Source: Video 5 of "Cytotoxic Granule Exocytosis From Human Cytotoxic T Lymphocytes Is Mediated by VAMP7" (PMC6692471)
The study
The authors ask which vesicle-membrane SNARE proteins (VAMPs) act in vesicle fusion at the immunological synapse of primary human CD8+ T cells, the contact a T cell forms with its target. They use live imaging, siRNA knockdown, killing assays and protein pulldowns.

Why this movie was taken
It looks at recycling endosomes, a vesicle population distinct from cytotoxic granules, after siRNA treatment. Cells carry mCherry-Rab11a, a recycling endosome marker (the main text says Rab11-GFP; the movie legend says mCherry), shown in greyscale. Left: non-silencing control siRNA (ns siRNA). Right: VAMP7 siRNA (siRNA1). Cells settle on anti-CD3-coated glass, which stands in for the target cell, and are viewed by TIRF microscopy, which lights only the zone next to the glass. By the methods, a sudden drop in a vesicle's fluorescence within 300 ms counts as fusion. The printed clock runs 00:00 to 06:58, apparently min:s. The legend gives a 5 µm scale bar; none is visible in the frames supplied.

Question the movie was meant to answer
How do Rab11a-labelled vesicles behave at the contact over time, and does VAMP7 siRNA treatment make any difference?

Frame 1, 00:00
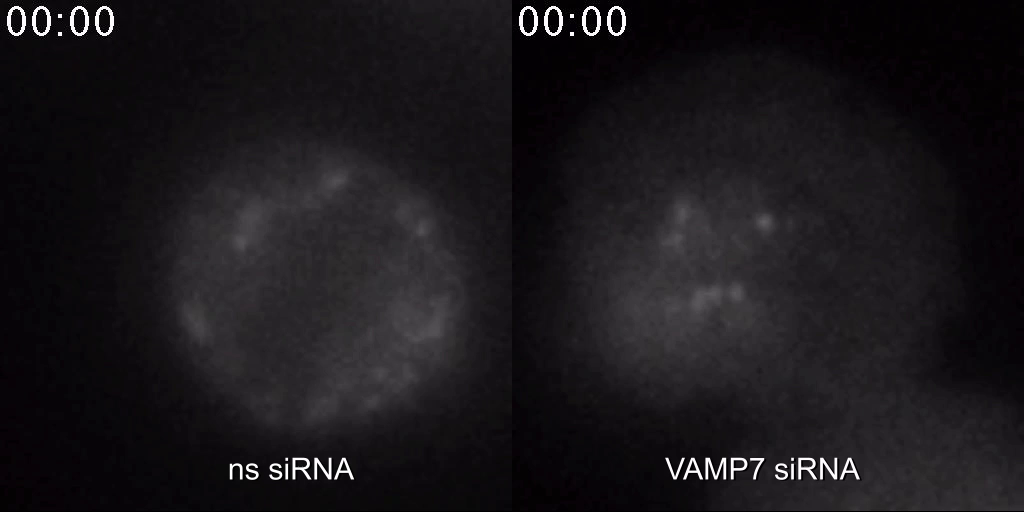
Two primary human CD8+ T cells are meeting anti-CD3-coated glass, which triggers their T-cell receptors as a target cell would. In T cells generally, this signal remodels actin and draws the centrosome to the contact, bringing recycling endosomes with it. Rab11a, the GTPase tagged here, marks these endosomes, which return internalised cargo to the plasma membrane and are distinct from the perforin- and granzyme-carrying granules. Fusion needs a vesicle SNARE to zip together with SNAREs on the plasma membrane. The experiment asks whether VAMP7 is that vesicle SNARE, or is needed earlier to deliver endosomes, by comparing a control cell with one given VAMP7 siRNA.

Both cells appear to be at an early stage of contact, with few endosomes near the glass. In the control, Rab11a forms soft patches around the margin of a dim cell footprint, leaving the middle poor in signal, probably because the nucleus or other organelles fill it. The VAMP7 siRNA cell holds a few discrete puncta, some in a short row, off-centre within a broader haze. The blur suggests that much of the label still lies deeper than the evanescent field. Neither the different layouts nor fusion can be interpreted from one frame of one cell each.

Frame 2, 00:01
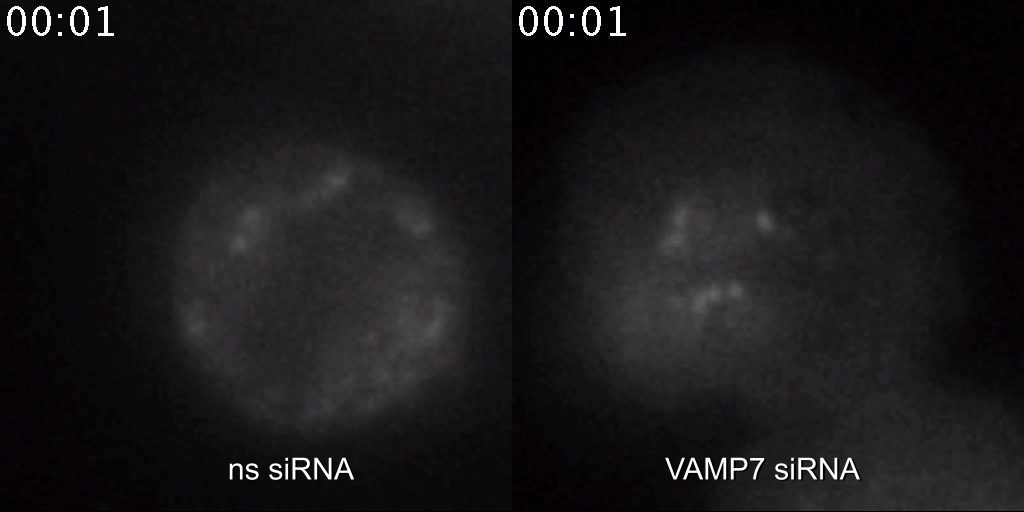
In both cells, most of the Rab11a endosomes near the glass stay where they were and make only small local movements. A vesicle carried steadily by kinesin or dynein can travel about a micrometre in one second, so groups that hold their positions are probably tethered, caught in cortical actin, or part of larger, slower endosomal clusters. In the control, the marginal patches keep their places while their outlines soften or lengthen slightly, and the weak label along one stretch of the margin becomes more diffuse. In the VAMP7 siRNA cell, the short row and its neighbouring cluster persist, and the solitary punctum looks slightly elongated, perhaps a tubule or two vesicles too close to resolve.

The slight dimming in the control could be endosomes shifting in depth within the evanescent field. It does not show fusion, because frames a second apart cannot test for a drop within 300 ms. No siRNA effect can be read yet.

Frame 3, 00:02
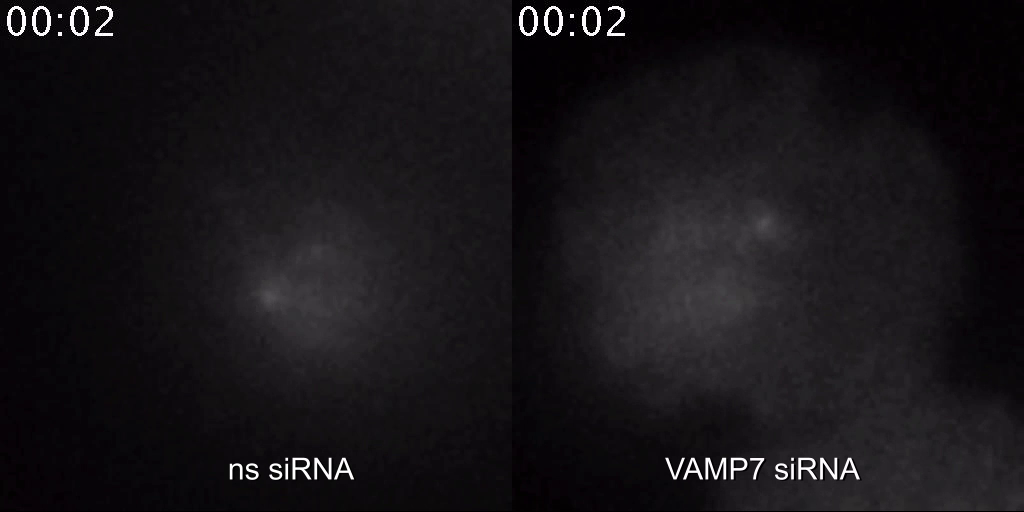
The control's endosomes have probably not moved en masse in this second. Its broad disc of marginal Rab11a patches gives way at once to a dim patch about half as wide, most simply explained by a switch in illumination or focus from deeper in the cell to the TIRF zone. If so, the earlier notes were wrong to place those patches near the glass. What remains shows the control resting on a contact much narrower than its body, as expected of a rounded T cell that has barely begun to spread. One Rab11a punctum sits at that patch's edge, beneath the formerly dark centre.

The VAMP7 siRNA cell changes less. It keeps a footprint nearly as broad as before, but its row and cluster fade into haze and only its solitary punctum persists, blurred. Many endosomes fusing in the same second, and in two separate cells, is implausible, so a shift of focus or depth is the likelier cause here too. One frame cannot say whether the row and cluster lie above the evanescent zone or have only been lost from view. The difference in spreading may reflect landing time and cannot be assigned to VAMP7.

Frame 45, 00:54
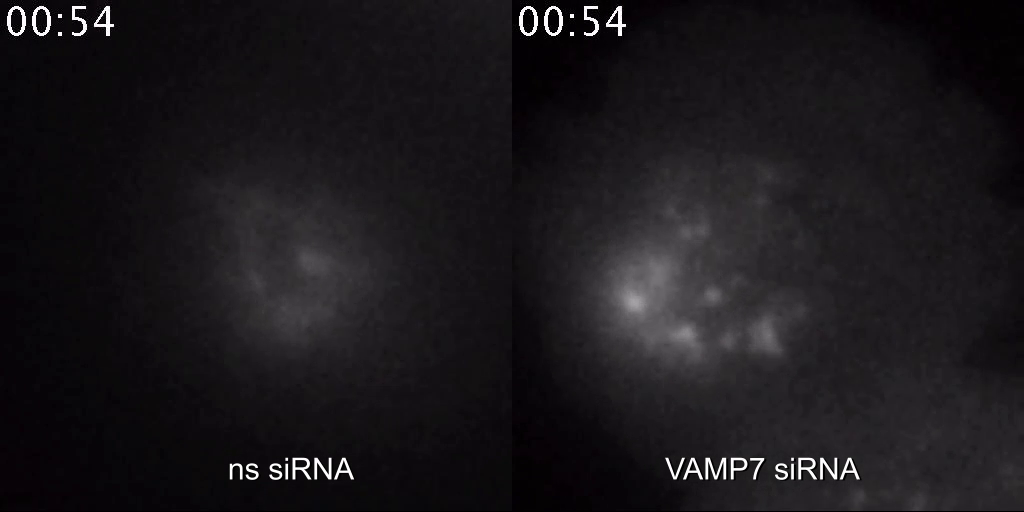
The VAMP7 siRNA cell already has Rab11a endosomes at its contact and gathers more while it spreads over the activating glass. Its row and cluster are back in the same places by 00:03, so their absence at 00:02 was a momentary loss of view, not fusion followed by fresh delivery. More puncta then appear, and the population rearranges into an off-centre arc with one dominant focus by 00:54. That focus may be the pericentrosomal recycling compartment approaching the membrane, although flattening of the cell could also press endosomes into the evanescent field.

Some endosomes disappear suddenly here. The solitary punctum, visible from the start, is gone between 00:09 and 00:11, and the central row shrinks to one punctum as members vanish in place at 00:32–00:33 and 00:39–00:41, each within little more than a second. Fusion with the plasma membrane would do this; quick withdrawal would too.

The control's edge punctum fades over about 15 seconds. By 00:54 it shows a faint, patchy ring and one soft spot, with a short extension on one side but little clear spreading. Its weaker signal may reflect expression or poorer contact. Endosome accumulation survives VAMP7 siRNA treatment in this cell, but its residual VAMP7 is unknown.

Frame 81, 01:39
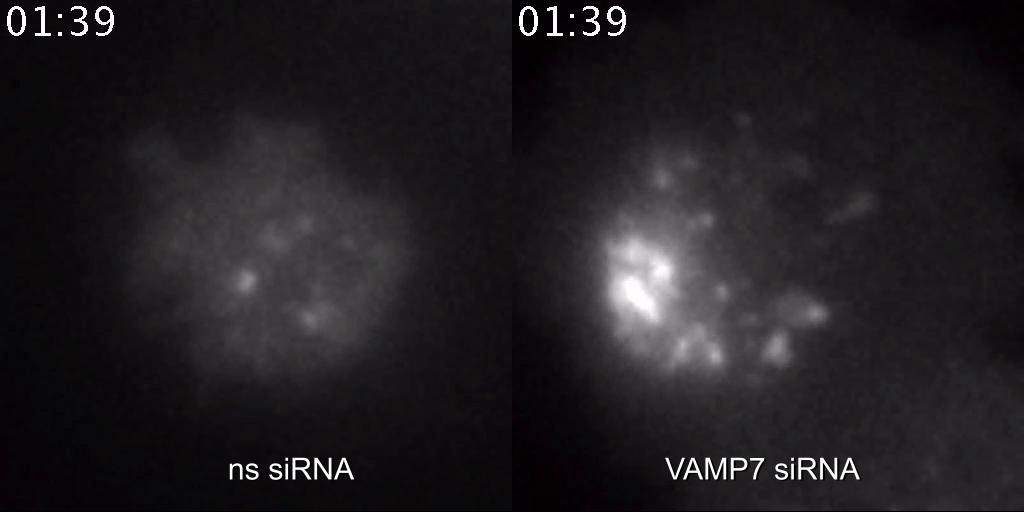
The control cell now spreads and begins to collect Rab11a endosomes at its contact. From about 01:02 its footprint widens steadily with a lobed, uneven margin, as expected if TCR-driven actin polymerisation pushes out lamellipodia. The soft spot seen at 00:54 fades by 01:04. At 01:19 thin lines cross the footprint for about a second, probably recycling tubules passing along the membrane; small puncta are distinct in their place by 01:23, and one persists and brightens. This delayed arrival weakens any reading of the control's earlier scarcity as an siRNA effect, since the cell had barely spread.

In the VAMP7 siRNA cell, the dominant focus brightens progressively in place and resolves into several crowded bodies. The nearby solitary punctum does not brighten with it, so general flattening is a poor explanation; a pericentrosomal endosome cluster descending toward the membrane, probably with the centrosome, fits better, though the centrosome is unlabelled. Along the arc, two groups look bridged from about 01:14 to 01:34 and are separate by 01:39, perhaps through tubulation or chance alignment. Endosomes accumulate in both cells, but accumulation alone does not report fusion.

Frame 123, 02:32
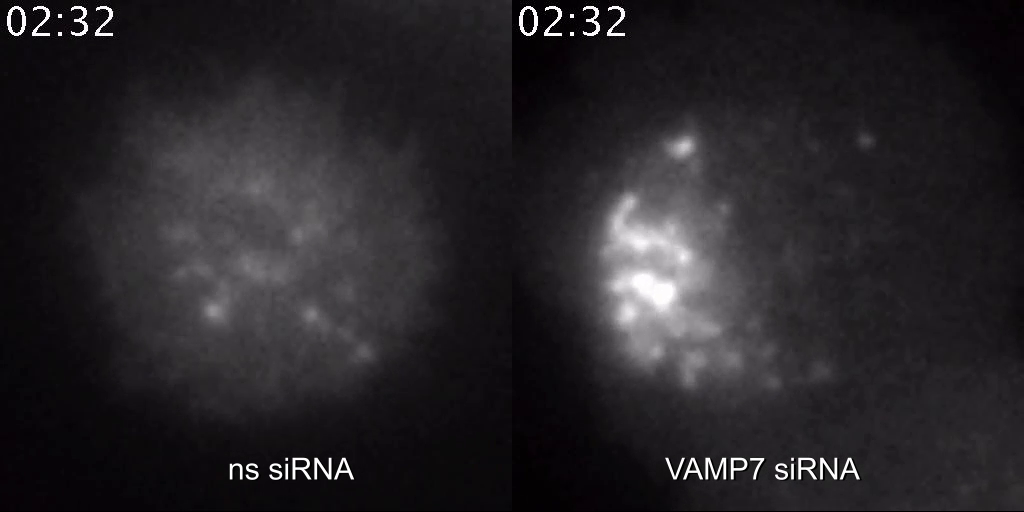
The control cell keeps spreading and now moves Rab11a endosomes dynamically through its contact. Its notched margin fills out into a rounder footprint, as expected if actin-driven lamellipodia advance between the earlier lobes. Its puncta multiply, and the bright one of 01:39 stretches at 01:48 into a line with a body at each end, as expected if a tubule pulls out of it and begins to divide. From 02:14 a short row reaches outward, extending nearly to the margin by 02:32, perhaps as endosomes line up along a microtubule or a tubule breaks into beads.

In the VAMP7 siRNA cell, the dominant cluster opens into a branched mass of vesicles and tubule-like elements, probably as the pericentrosomal compartment fans out against the membrane. A patch at one end of the arc condenses into a compact body. At the other end the loss is stepwise: at 01:42–01:43 the bright endosome at the tip vanishes into a broad disc around it, and nearly all the disc's signal is gone by 01:54. Most of the label stays in place at first, so that endosome probably merged with a larger one or spread its membrane into the surface. A nearby punctum then disappears within about a second at 02:07–02:08. These losses are too local and sudden for inward transport of the whole group and resemble fusion, but a second is too coarse to prove it.

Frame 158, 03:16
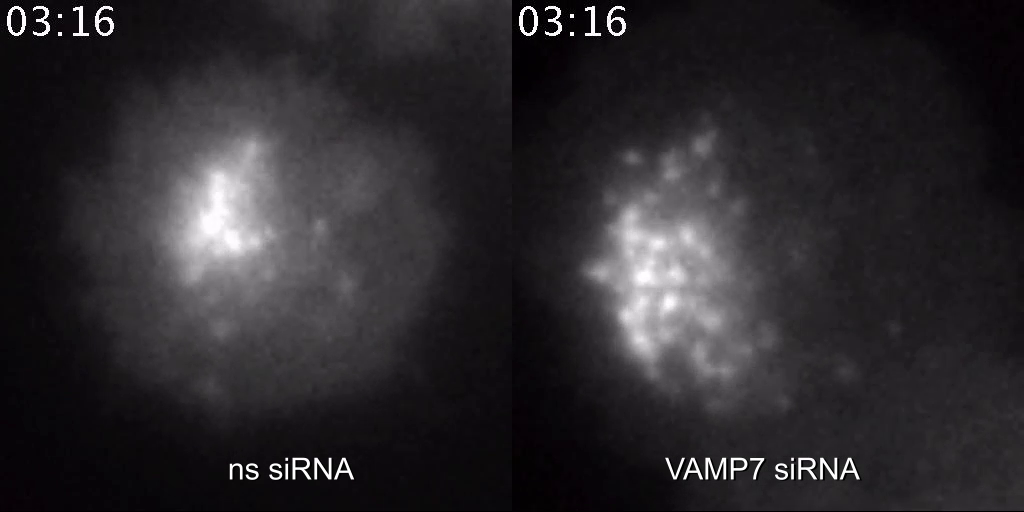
The control cell now brings its main Rab11a endosome pool to the contact, the step the VAMP7 siRNA cell began much earlier. One soft spot appears off-centre at about 02:46, haze gathers around it by 02:54, and patches merge into a bright, compact mass by 03:16. Signal that starts diffuse and strengthens in place suggests a cluster descending through the evanescent field, probably with the centrosome. The footprint hardly widens, so spreading alone is a poor explanation. The outward row loses its puncta within about seven seconds, but a thin, straight line returns along the same path at 02:46–02:51, which favours a lasting track, probably a microtubule, used by beads and tubules in turn.

A control punctum beside the mass brightens in place until 03:02, loses about half its contrast within the next second as a fainter neighbour stands out, and both are gone by 03:07. That sudden, partial loss makes it a candidate fusion; division followed by withdrawal also fits.

In the VAMP7 siRNA cell, the branched mass resolves into many separate puncta, and the compact body at the arc's end elongates and then divides into several, perhaps by tubule fission or by crowded vesicles dispersing. Both cells therefore deliver endosomes, on different schedules, which may only reflect contact timing.

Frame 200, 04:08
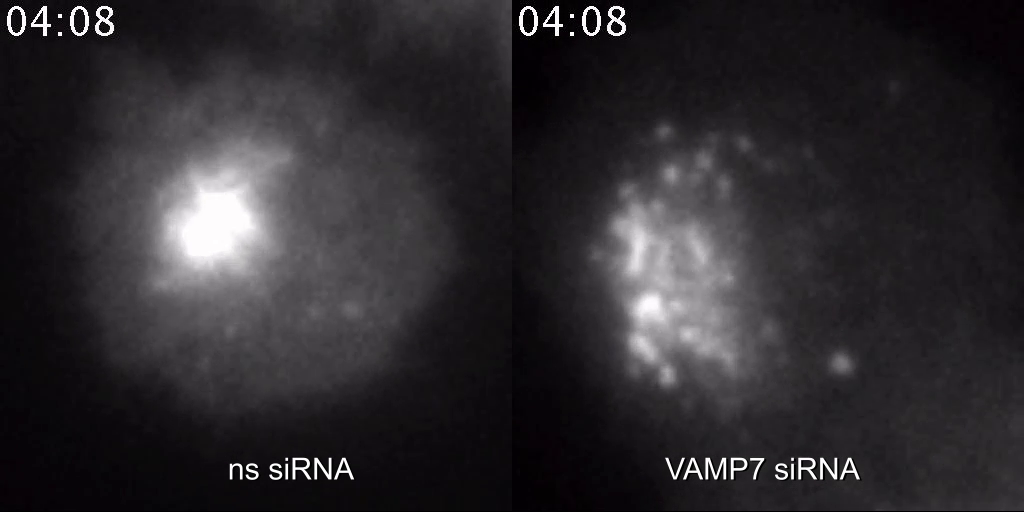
The control cell keeps gathering Rab11a endosomes into one compact compartment at the contact. The mass fills in and rounds up, brightening most between 03:16 and 03:33, while the footprint barely widens. This supports a pericentrosomal pool descending and packing around the centrosome. The core is now saturated, which hides single vesicles and any later gain. Tapered arms reach out from opposite sides by 04:08, perhaps tubules or endosomes strung along microtubules.

Outside the mass, control endosomes leave abruptly. The brightest member of a row present at 03:33 holds its place for about ten seconds and then vanishes within one second at 03:42–03:43, leaving nothing beside it, as fusion with the plasma membrane would look. Another sits still from 03:16 to 04:04 and is gone at 04:05, though a fainter spot just outward may be the same endosome displaced.

The VAMP7 siRNA cell holds a looser pool, which becomes somewhat sparser and dimmer as puncta at one end of the arc separate. Outward transport, withdrawal, fusion or bleaching could contribute. One isolated endosome brightens by 03:33 and then stays put, as if tethered or docked. That is not evidence of blocked fusion, because the second control endosome also held its place, for nearly 50 seconds.

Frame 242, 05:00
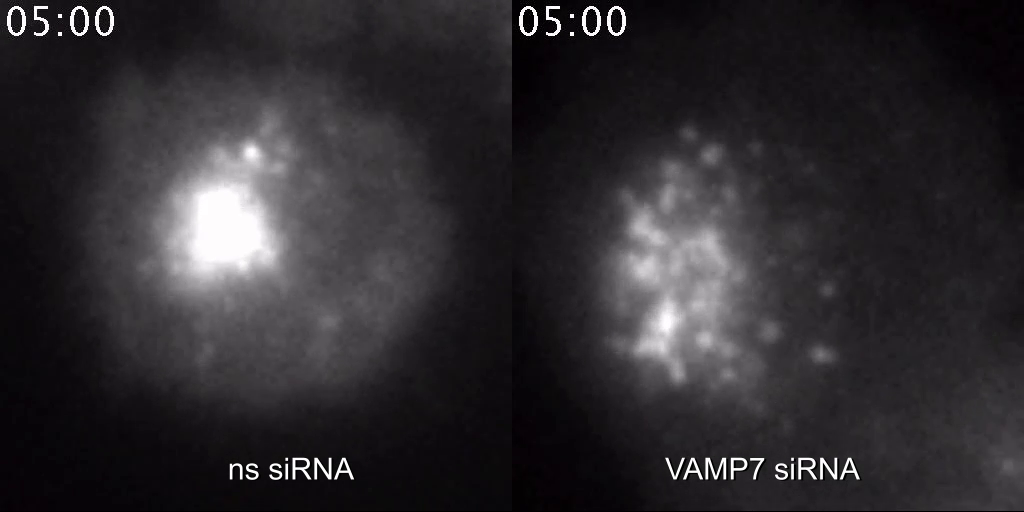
Both cells have finished the main delivery of Rab11a endosomes and are now reshaping a pool that stays at the contact. In the control, the saturated core and the footprint barely change. One tapered arm fades by 04:17, while the other breaks up into a bright punctum and smaller neighbours by 05:00. This favours vesicles strung along a track, or a tubule fragmenting, over a stable tubule.

In the VAMP7 siRNA cell, the brightest body lengthens by 04:25 and links with the group beside it into a forked structure by 04:43, which then dims. Tubulation, endosome-endosome fusion or overlap could explain this. The isolated endosome, which I called static, extends a tail toward the pool from 04:17, looks nearly divided at 04:25 and is brightest at 04:48. It then shortens and loses about half its signal over the next ten seconds, while a separate punctum appears nearby. A loss that slow fits fission or partial withdrawal better than one exocytic event, which should take a fraction of a second. Remodelling thus continues after VAMP7 siRNA treatment.

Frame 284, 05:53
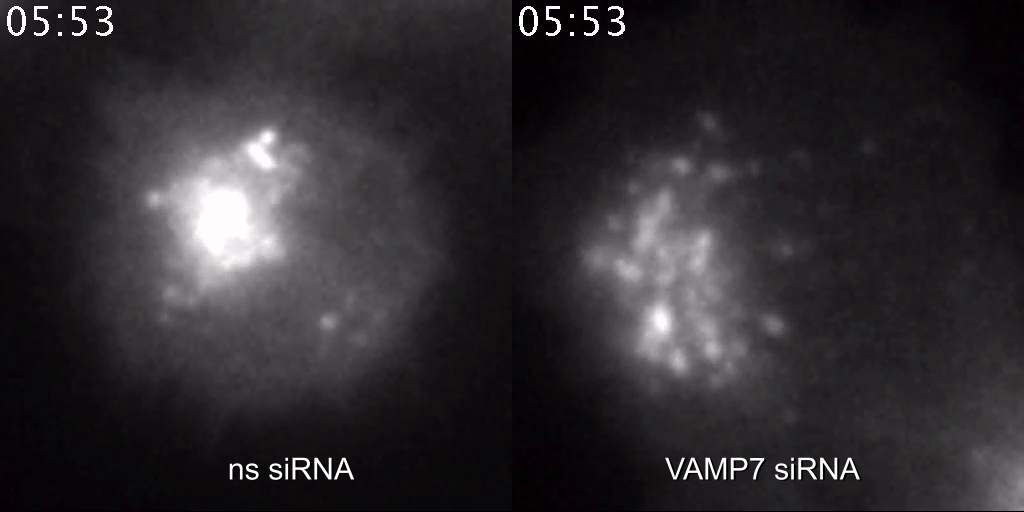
The control cell now loosens its packed Rab11a pool, as the VAMP7 siRNA cell did earlier. From about 05:20 the saturated core shrinks while the signal around it rises, and puncta emerge on several sides by 05:53. Bleaching or lifting of the whole pool would dim core and surround together, so endosomes are probably dispersing outward or becoming resolvable as the pool flattens. Beside the core, a pair of bright endosomes lasts from 05:09, drawing together into an angled, partly elongated body, perhaps by clustering or tubulation; control puncta are therefore not all short-lived. Farther out, what seems to be one endosome drifts until 05:27, then holds its place, as if tethered.

In the VAMP7 siRNA cell, the pool keeps rearranging around a persistent bright body, while two endosomes outside it are lost. The small punctum that had appeared by 05:00 is steady until 05:08 and absent at 05:09, with nothing new beside it. The shrunken isolated endosome holds its place until 05:39, then fades over two to three seconds, with a faint halo as it first dims; its neighbour remains. The first loss looks like fusion. The second is slower, so fusion with label spreading in the membrane and withdrawal both fit. Sudden losses thus continue after VAMP7 siRNA treatment.

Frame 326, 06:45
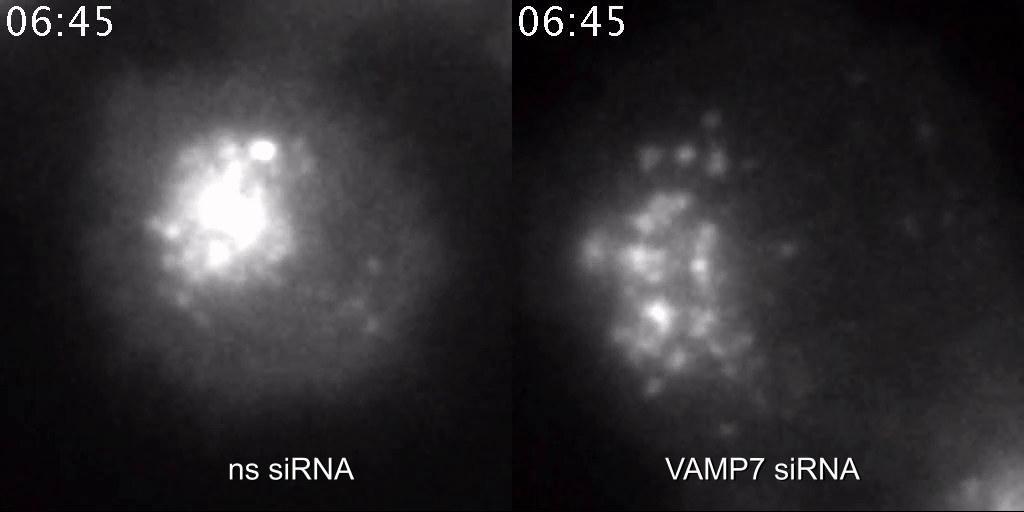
The control cell repacks its Rab11a pool, so the loosening I described at 05:53 was temporary rather than lasting dispersal. The saturated core grows from 06:10, stays broad through 06:37, then frays into puncta again by 06:45. A gain this size is not bleaching; endosomes are probably moving in and out around the centrosome, or part of the pool is shifting in depth. The angled pair beside the core condenses by 06:28 into one compact body, through endosome-endosome fusion, tight clustering or tubule retraction. The seemingly tethered outer endosome holds for about half a minute and then disappears in one step: bright at 05:56, it is a faint ring at 05:58 and nothing a second later. Label spreading outward from a fusing vesicle would look like that, making it one of the control's clearest candidates.

In the VAMP7 siRNA cell, the pool separates into clearer puncta around its persistent bright body, and a small group at one end holds its arrangement from 06:19. The remaining neighbour of the lost outer endosome dims from 06:09 to 06:12, lingers, and is gone by 06:31, a slower course that suggests withdrawal or fission. Endosomes are lost and retained in both cells, so no VAMP7-dependent difference is established.

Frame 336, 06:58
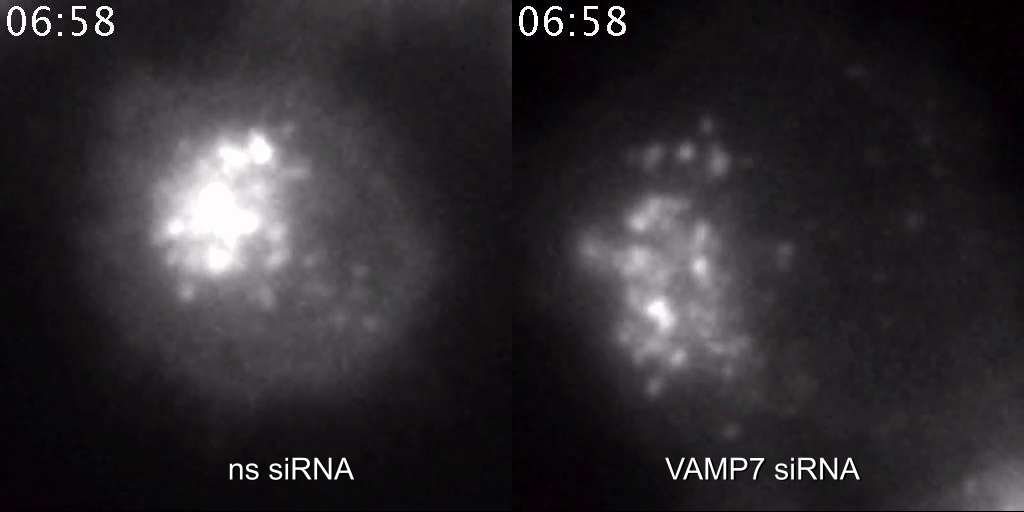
The control cell keeps remodelling its Rab11a pool to the end, loosening it again around a persistent core. The saturated region becomes smaller and more ragged, and puncta on its flanks stand out by 06:58. The compact body beside it gains a bright neighbour from about 06:52, and the two look joined by 06:58. Clustering, endosome-endosome fusion or simple overlap could explain this. A faint, tubule-like element beside them shifts shape, and a few dim puncta remain scattered toward the margin.

The VAMP7 siRNA cell changes little. Its small group at one end of the pool still holds its arrangement, about 40 seconds after I first noted it, and its brightest body only lengthens slightly. Tethering or slow turnover would explain that, but it is not proof of blocked fusion.

Overall, Rab11a endosomes reached the contact, stayed mobile and were at times lost within about a second in both cells, so VAMP7 siRNA abolished neither delivery nor fusion-like losses here. Frames just over a second apart still cannot confirm a drop within 300 ms, and one cell per condition cannot establish a difference in rate.

